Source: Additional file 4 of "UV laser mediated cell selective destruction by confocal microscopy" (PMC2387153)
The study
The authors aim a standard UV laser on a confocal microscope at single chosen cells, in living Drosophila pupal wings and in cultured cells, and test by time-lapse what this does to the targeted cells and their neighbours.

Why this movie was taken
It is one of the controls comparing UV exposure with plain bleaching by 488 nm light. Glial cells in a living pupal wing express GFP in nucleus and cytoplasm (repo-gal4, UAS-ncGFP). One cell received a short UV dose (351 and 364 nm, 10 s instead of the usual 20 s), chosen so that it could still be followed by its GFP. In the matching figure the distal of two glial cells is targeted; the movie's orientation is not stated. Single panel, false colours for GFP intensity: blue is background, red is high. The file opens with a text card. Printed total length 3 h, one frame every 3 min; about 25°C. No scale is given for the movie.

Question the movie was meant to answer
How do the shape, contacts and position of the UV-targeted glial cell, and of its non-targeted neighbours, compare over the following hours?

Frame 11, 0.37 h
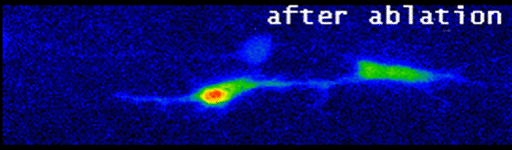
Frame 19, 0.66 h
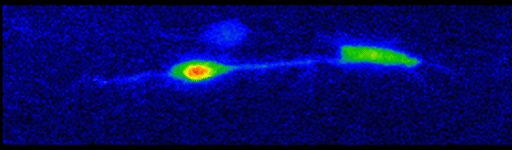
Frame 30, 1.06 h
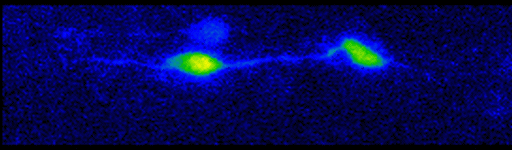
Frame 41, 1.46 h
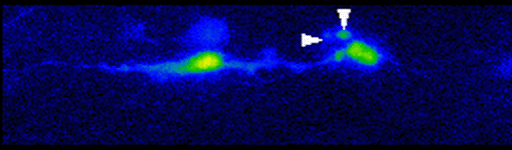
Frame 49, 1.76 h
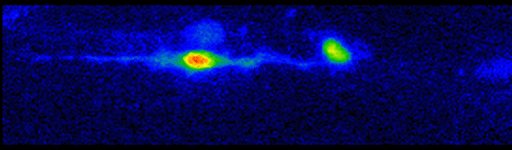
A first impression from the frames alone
The dim 'reference' glial cell moves up to the neighbour's cell body, parks beside it for over an hour, then moves again. Seen: just after UV this dim cell sits well toward the target relative to the neighbour's nucleus. By about 0.9-1.06 h it lies almost level with that nucleus, having travelled clearly farther than either chain cell. It stays there until about 2.3 h, and later moves in the same direction as the neighbour, more slowly. The notes used it as a nearly static reference. Inference: it may be a glial cell on a parallel track or in another focal plane, with stop-and-go movement linked to the neighbour's pause. If so, the neighbour's stillness before 2.3 h may owe more to this cell, or to a shared tissue cue, than to the damaged partner. It also weakens drift arguments that use this cell as a fixed point.

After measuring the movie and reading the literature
Faint cell slides level with healthy neighbour
In one movie a faint cell beside the damaged glial chain slides about 10 micrometres until it is level with the healthy neighbour and stays level for over an hour, but faint cells in an undamaged wing slide at a similar speed, so it may be mostly carried by the tissue, and the cause was not tested.

Glia of the developing fly wing sit in chains along a nerve and travel toward the body. Here the distal cell of a pair received a mild UV dose. A third, fainter cell lies beside the pair, and the first reader noticed that it does not stay put.

That holds for the 1 cell in the 1 movie available. Just after UV it lay about 43 pixels (11 um) toward the target from the neighbour's nucleus. Over 36 min it moved left at 0.31 um/min, three times faster than either chain cell, against a scatter of under 3 pixels. By 30-51 min it was 4 um from level, and from 84 to 135 min within 1 um. The neighbour then left at twice its speed. Two details need correcting: it is still in the field for only 48 min, and 'out of focus' is a guess, because the Methods describe z projections.

Why it moves is untested. The deciding test needs a tissue landmark during the approach, and none is in view. The best substitute is the bleaching control, where no cell is damaged. There 3 of 3 dim bodies drift the same way at 1.0 to 1.5 pixels per minute, a range that includes this cell's early speed; two of the three keep nearly constant spacing, and the distal one lags. A lag of similar size separates the two dim bodies here. Pupal wing tissue is known to flow along this axis (PMC4574473). So I favour a mostly passive passenger, at 50%.

The control also counts against me. None of its 3 dim bodies outran its chain cell as this one did, and none stopped. I have therefore lowered my estimate and raised a self-moving cell to 35%. Simple rotation of the specimen fails: it predicts the cell 45 pixels from the neighbour, and it was at 18. The lack of step-by-step correlation between the two dim bodies here means little, since bodies that do travel together in the control also show none.

The proposed link to the neighbour's pause has little support: one pair, no comparison, and a neighbour that was already slow while the dim cell was still travelling and later left it behind.

The paper shows the cell in Figure 2b and never mentions it; similar bodies appear unlabelled in Figure 2a. What stands is practical: this cell cannot serve as a fixed point when judging drift. It is a caution for reading this movie, not a new biological finding.

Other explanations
1. Self-propelled cell (glia on another track or layer, precursor, hemocyte), about 35%. For: threefold the chain's speed, a 48 min stop, neither seen in 3 of 3 control bodies; wedge-like shape late. Against: no resolved processes; speed within the control drift range. Identity untested.
2. D holds N back, or one cue links their pauses, about 6%; n = 1 pair, no case without a companion to compare. For: D and N steps correlate weakly (r 0.34-0.38), both slow at 36-84 min. Against: N is already slow while D is travelling; shared y steps (r 0.3 to 0.7) fit whole-field shake as well; N leaves at twice D's speed from 135 min. Contact cannot be judged.
3. Rigid rotation or tilt of the specimen as the whole cause, about 4%. Tested: the chain turns 3.4 degrees on averaged ends (6 at the extremes); starting from D-N +42 px this predicts +45, observed +18. N-target length stays near 173 px (range 162-176), so no foreshortening.
4. Tracking or display artefact, under 5%: rejected by overlays and residuals.

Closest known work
PMC4574473 (Etournay 2015; opened, passages only): nearest. Hinge contraction drives proximal-distal tissue flow in the pupal wing from about 16 hAPF. Same: bulk movement along the wing axis. Differs: epithelium, no glia or dim bodies; I extracted no speed to compare.
PMC2387153 (source; opened): same images, cell not discussed.
PMC5114015 (opened, passages): L1 glia migrate proximally from about 18 hAPF; differs in nerve, and no off-chain companion in the passages read.
PMC6122984 (opened, passages): hemocytes in wing veins by 40 hAPF, a possible identity at a later stage.
The group's 2004 time-lapse and ablation paper was not found and not read.
Left as new: only the measured path of one unlabelled cell, and the warning that it is not a fixed point.

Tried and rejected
First D tracker slipped onto the chain; replaced. Kymographs gave no usable static landmark early. R as reference fails before about 84 min. Rigid rotation and foreshortening tested and rejected. Step correlation as a test of shared carriage rejected: its positive control, A against B in S3, also reads about zero. Earlier wording that dim bodies in S3 'slide as a unit' withdrawn: true of A and B only, 2 of 3. No match to a phase of tissue flow attempted, as the movie's stage is not given.

